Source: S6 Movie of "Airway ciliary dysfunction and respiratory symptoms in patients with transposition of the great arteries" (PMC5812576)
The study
The authors recruited patients with isolated transposition of the great arteries (TGA), a congenital heart defect, without other visceral laterality defects. They assessed airway cilia by videomicroscopy of nasal tissue, and also measured nasal nitric oxide, recorded respiratory symptoms and sequenced exomes. Ciliary motion was scored by a panel blinded to clinical status.

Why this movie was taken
Nasal epithelium was scraped from the inferior turbinate with a Rhino-Probe and filmed. In a subset of patients the tissue was then cultured so that it regrew cilia (reciliation) and was filmed again, to check for secondary causes of altered motion. Both panels are from one TGA patient (7129): A (top), the initial nasal scrape; B (bottom), epithelium after reciliation in vitro. The images are greyscale light microscopy with no fluorescent marker visible. Each panel has a white scale bar whose length is not stated in the text available. The file has 500 frames; the frame interval and playback speed are not given.

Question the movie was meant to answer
How do the cilia of this patient move in the initial scrape and after reciliation, and how do the two compare?

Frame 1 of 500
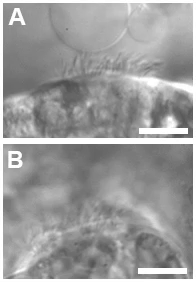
Multiciliated cells of the human nasal lining are seen here side-on, their columnar bodies packed together and their apical surfaces facing the fluid. In healthy airway, each such cell carries a couple of hundred motile cilia. Dynein arms slide the microtubule doublets of the axoneme, and regulatory structures turn that sliding into a stiff power stroke and a curled recovery stroke, coordinated between neighbours so that mucus is swept along. Related motile cilia in the embryonic node help set left-right asymmetry, which probably explains why airway cilia are being examined in a patient with transposed great arteries. Regrowing cilia in culture tests whether any abnormal motion is intrinsic to the cells or secondary to infection or inflammation in the nose.

In the initial scrape, cilia are present and reasonably long, and they cover the crest of the epithelial edge while the flanks look sparse or bare. Their shafts point differently along the row, from near upright to strongly tilted, which could reflect different beat phases or poor alignment. The smooth spheres touching their tips are probably blebs or swollen detached cells. The reciliated epithelium also bears cilia, a fuzzier fringe over a rounded surface, so ciliogenesis has occurred. One frame cannot show whether either set beats.

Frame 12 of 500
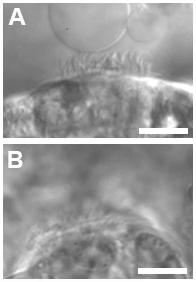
Dynein-driven bending is under way in both preparations, so the patient's cilia are motile and the regrown axonemes work too. In the initial scrape, the cilia at one end of the row start strongly tilted outward with hooked tips, then swing back to nearly upright. Their lower shafts straighten while the tips still trail, as expected if the bend starts near the base and travels outward. Cilia at the other end lean against and cross their neighbours, and a second crossing forms near the middle of the row. Neighbouring cilia are therefore at different points of their beat; this could be a metachronal lag, or separate groups beating out of step. The varied tilts noted earlier reflect beat phase at least in part. The cell bodies stay still, which rules out tissue drift.

On the reciliated epithelium, the tuft at the crest leans over and flattens toward the surface. Less than a clear full cycle is visible and the frame interval is unknown, so neither beat frequency nor normality can be judged, nor which stroke is the power stroke.

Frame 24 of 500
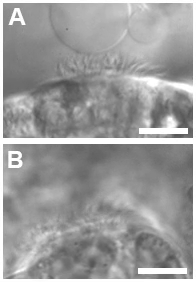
The cilia at the outer end of the initial scrape now make what is probably their power stroke. They stand nearly upright, then swing outward with long, fairly straight shafts and end fanned low over the surface. This outward swing takes six to ten frames, whereas the preceding return was slower. That asymmetry, with the straight shafts, fits dynein activity driving an effective stroke away from the crest; isolated tracheal cilia also beat with a fast effective and a slow recovery stroke [PMC6197291]. The sphere above the row is nudged outward by under 2% of the scale bar as the cilia sweep, as moving fluid or touching tips would do. The low posture differs from the hooked one of the first frame, so it is not yet a completed beat.

The outermost cilia tilt first and their inner neighbours follow within a few frames. Within this outer group the phase therefore travels opposite to the proposed power stroke, the pattern called antiplectic. The far end keeps a different posture, and whether it belongs to the same wave is not clear.

On the reciliated epithelium, the flattened crest tuft rises again late in the interval, so its bending is reversible too. Its overlapping, blurred shafts prevent a comparison of waveform.

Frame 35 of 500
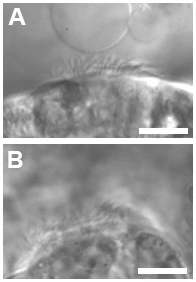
The outward stroke in the initial scrape is being handed inward along the row. The outermost cilia already lie low as the interval begins, then their neighbours tilt, and the mid-row cilia sweep the same way around frame 29, about nine frames after the outer group. They end as a set of nearly parallel, leaning shafts. Cilia at the opposite end stay closer to upright and separate into distinct shafts. In this beat tilt spreads against the stroke direction, which fits antiplectic coordination, perhaps through hydrodynamic coupling. One beat cannot show whether the larger lag at mid-row is a fixed delay.

The outermost shafts stay low and become more curved instead of standing up again, as in a pause after the stroke or early recovery.

On the reciliated epithelium, the crest tuft rises further and its shafts become more distinct until about frame 30, then it starts leaning over again by frame 35. The fringe on the flank also lifts, suggesting that motility extends beyond the crest, but its waveform remains unresolved.

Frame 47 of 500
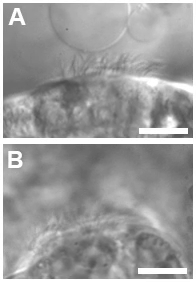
The outer cilia of the initial scrape go through recovery, dynein activity now bending them back against their earlier stroke. They lie almost flat at first, then lift slowly from the base while their tips still trail outward, and are only partly upright by the end. Just inward, shafts arch into hooks midway through the interval and then straighten, consistent with a bend travelling toward the tip. Recovery takes far longer than the outward swing, supporting the power-stroke assignment. The outer cilia's hooked posture at frame 47 closely repeats that of frame 1, so their full beat lasts about 46 frames.

Cilia at the opposite end splay and make a small outward movement of their own near frame 45, while the outer group is recovering. The two ends are thus at opposite phases, either from a long metachronal lag or from independent beating.

On the reciliated epithelium, the raised crest tuft sweeps over and flattens again, largely within the first half of the interval. Flattening has now recurred after roughly 32 frames, so the regrown cilia appear to beat cyclically, though their individual waveform is still unresolved.

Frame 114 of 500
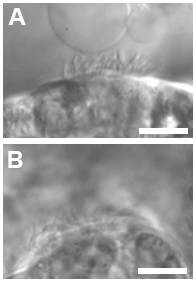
The scrape's cilia do not share one rhythm, which reveals poor coordination along the row. The outer cilia keep the same waveform and reach: they lean out by frame 68, fan low by 79, arch into hooks near 97, stand upright at 103 to 108 and lean out again at 114, a beat of about 46 frames. The fall is still quicker than the low phase plus return, and within this group the inner neighbours still trail the outermost by a few frames.

The mid-row cilia just inward sweep outward near frame 96, when the outer group is in mid-recovery. That is about 67 frames after their sweep at 29, and 28 frames behind the outer group instead of nine. A fixed metachronal lag would not change this way, so the inner cilia probably beat at their own, slower rate. Motor activity is sustained, but the dynein cycles on the two sides of mid-row are not locked together.

On the reciliated epithelium, the crest tuft stands with separate shafts near frames 91 to 97, then sweeps over and is flat by 114; sweeps near 68 and 100 give a beat of about 32 frames. Different recording conditions could explain the apparently quicker rhythm. Regrown axonemes sustain cyclic motion, which argues against gross immotility intrinsic to these cells.

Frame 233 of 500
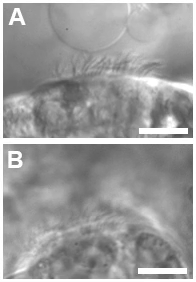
Both epithelia keep beating, which requires continuing ATP supply and regular switching of dynein activity along the axonemes, but the scrape still runs on more than one clock. Its outer cilia sweep outward near frames 114, 159 and 206. In the last of these beats they arch upward by 199, lean at 204, fan outward by 210, lie low through 227 and are hooking upright again at 233, close to their posture at 187. The beat of about 46 frames therefore holds, with a quick outward stroke and a longer low phase and recovery.

The mid-row cilia sweep only near 164 and 217, five and then about eleven frames after the outer group. This looks like metachrony, yet the lag was far longer in the previous interval and is growing again, so the two groups are drifting past each other in phase. The cell bodies look unchanged.

On the reciliated epithelium, the crest tuft sweeps over near 132, 161, 197 and about 226, a beat of about 32 frames. The adjoining upper flank shares this rhythm, whereas cilia lower on the flank take about 37 frames. Regrown cilia thus beat steadily, again arguing against gross immotility, though not all at one rate.

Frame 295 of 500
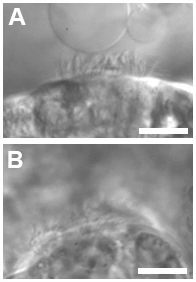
Dynein-driven beating continues in both epithelia with no sign of slowing or seizing, and the scrape's two groups are now clearly out of step. The outer cilia stand and begin to lean outward at 249, are low by 255 to 261, arch through recovery from 272 to 283, and are upright and starting to fan out again at 295. That 46-frame return upholds the beat length and the quick-stroke, slow-recovery asymmetry.

The mid-row cilia tilt outward gradually between about 266 and 285, while the outer group is low or recovering, and so finish just before the next outer stroke instead of following the last one. At 295 they still lean outward as the upright outer cilia meet them, and the shafts cross at the border between the groups. The crossing thus reflects neighbours with different beat rates, although misaligned basal bodies could add to it.

On the reciliated epithelium, the crest tuft stands out at 249 and again by 283, with sweeps near 256 and 289, matching a beat of about 32 frames. Motility persists in both preparations, but blurred shafts in the regrown cilia prevent a fair waveform comparison.

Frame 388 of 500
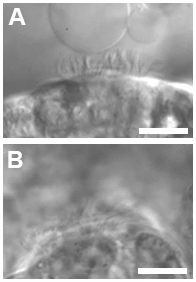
Dynein-driven beating persists in both preparations, so the axonemes still have ATP and regular switching between strokes. In the initial scrape, the outer cilia lean out at 342, fan low by 348 to 353, and stay low and curved through 365. They then arch into hooks at 371 to 377 as the base lifts ahead of the trailing tip, and are upright by 382. At 388 the outermost are swinging out again, confirming a beat of about 46 frames.

The mid-row cilia sweep outward between about 330 and 342, just before the outer group does. A wave passing inward would give the reverse order, so this is asynchrony between the groups rather than metachrony. Their leaning shafts cross the upright outer ones at 342; by 388 they have returned and stand separate.

On the reciliated epithelium, individual shafts keep a beat of about 32 frames, with the tuft raised near 342 to 348 and again near 371. Its overall sway is weaker than early in the movie, probably because cilia on the two sides of the tuft no longer sweep together. The full bending in the scrape argues against globally stiff cilia there; blurred regrown shafts leave subtle defects open.

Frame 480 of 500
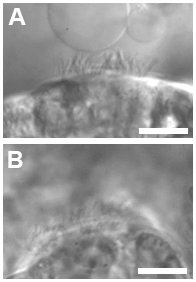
The motors show no fatigue, but they remain on separate rhythms. In the initial scrape, the outer cilia sweep near 388 and lean out again at 434, lie low from 440 to 457, lift from the base into hooks at 463 to 469, stand at 474 and lean out at 480, so the 46-frame beat holds.

The mid-row cilia sweep near 392 and 447, about 55 frames apart, so their lag behind the outer group grows from a few frames to about a dozen within one beat. The mid-row crossing returns at both 434 and 480 because the outer cilia reach the border upright once per beat, whatever their neighbours are doing; it does not mark a steady phase difference. The step in beat rate may lie at a boundary between cells, though no junction is resolved. The far end of the row moves less and more irregularly, roughly every 65 to 80 frames.

On the reciliated epithelium, the crest tuft is raised near 445 and again by 474, lying lower around 457 to 463, consistent with a 32-frame beat. The upper flank shares that rhythm, but cilia farther down the flank take about 36 to 40 frames. Bending survives regrowth; whether the quicker beat is biological or reflects recording conditions remains open.

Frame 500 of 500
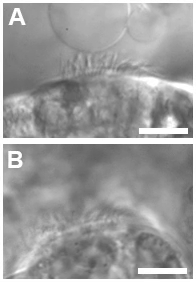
The outer cilia of the initial scrape complete another effective stroke, again starting at the outermost edge. These shafts are already low at 480 to 483 while their inner neighbours stand; the neighbours then swing outward with fairly straight shafts by 487, and the whole group lies low and curved from 490 to 500. The dynein-driven stroke thus takes under ten frames before the long low phase, as in earlier beats.

The mid-row cilia stay fairly upright and only begin their own outward sweep at the very end, over fifteen frames behind. The flattened group therefore ends abruptly beside upright shafts. This break separates groups with different beat rates, so fluid is probably swept less effectively than by one continuous wave.

On the reciliated epithelium, the crest tuft leans over by 487 to 490 and is rising again by 500, in keeping with its beat of about 32 frames. Both preparations therefore sustain cyclic bending, so regrowth preserves motility. Without a timebase or clearer regrown shafts, neither normal frequency nor freedom from a subtle waveform defect can be claimed.

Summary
Multiciliated nasal cells beat throughout the movie, before and after regrowing their cilia, but neighbouring groups do not keep one rhythm. Dynein motors slide axonemal doublets, and regulated switching turns this sliding into cyclic bending.

In the initial scrape, the outer cilia stand nearly upright, sweep outward within about 6–10 frames, lie low, then lift from the base with hooked shafts and trailing tips. The fast, fairly straight sweep is probably the power stroke. It repeats every 46 frames for over ten beats without slowing. Within this group inner cilia trail the outermost by about four frames, as in antiplectic metachrony if the stroke assignment is right. The mid-row cilia instead beat about every 58 frames (53–68 between sweeps), and the far end moves less and irregularly, about every 65–80. Cell bodies stay still, so the cilia produce the motion; a sphere above them rocks slightly with the outer beat.

On the reciliated epithelium, the crest and upper flank beat about every 32 frames, the lower flank every 36–40. Regrown axonemes are therefore motile.

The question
In the scrape, the outer cilia bend through a wide arc, but the row beats asynchronously. Mid-row cilia sweep 9 frames after the outer group at frame 29, about 28 after at 96, and just before it at 338. After reciliation, cilia still beat cyclically, with more beats per frame and a smaller spread of rates; the crest tuft's joint sway weakens in the second half. Overlapping, blurred shafts hide their stroke shape.

For comparison, the study's healthy-control movie shows 33–36 frames per beat along most of its row. Asynchrony is thus strong in the scrape and milder after regrowth. Uncoordinated beating counts as dyskinesia in clinical work, where subjects without primary ciliary dyskinesia often show it in fresh samples and less after culture [PMC3934921]. The movie fits a partly secondary cause with some residual discoordination, but one field per condition cannot prove it. Without a timebase or matched recording conditions, frequency cannot be called normal or abnormal.

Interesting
1. Beat length jumps from 46 to about 57 frames at mid-row, where shafts cross (frames 295, 342, 434, 480). A cell boundary, damage from scraping, inflammation or an intrinsic coordination defect could cause this; healthy samples also lose coordination hours after collection [PMC8305583]. Confidence is high for the step, low for its cause. Label junctions and basal feet after filming, and map beat rate from above in fresh tissue.

2. The regrown crest completes a beat in about 32 frames, against 46 or more in the scrape. Shorter axonemes, changed dynein regulation or less mucus load could explain this, as could temperature or camera rate. Confidence is high for the ratio in frames, low for biology. Film both at one temperature and rate, and measure cilia length.

3. The outer scrape cilia linger low after the outward sweep. A rest between strokes, delayed recovery or contact with the surface is possible. Confidence is moderate for the pause, low for abnormality. Trace single shafts at high speed against controls, varying viscosity.

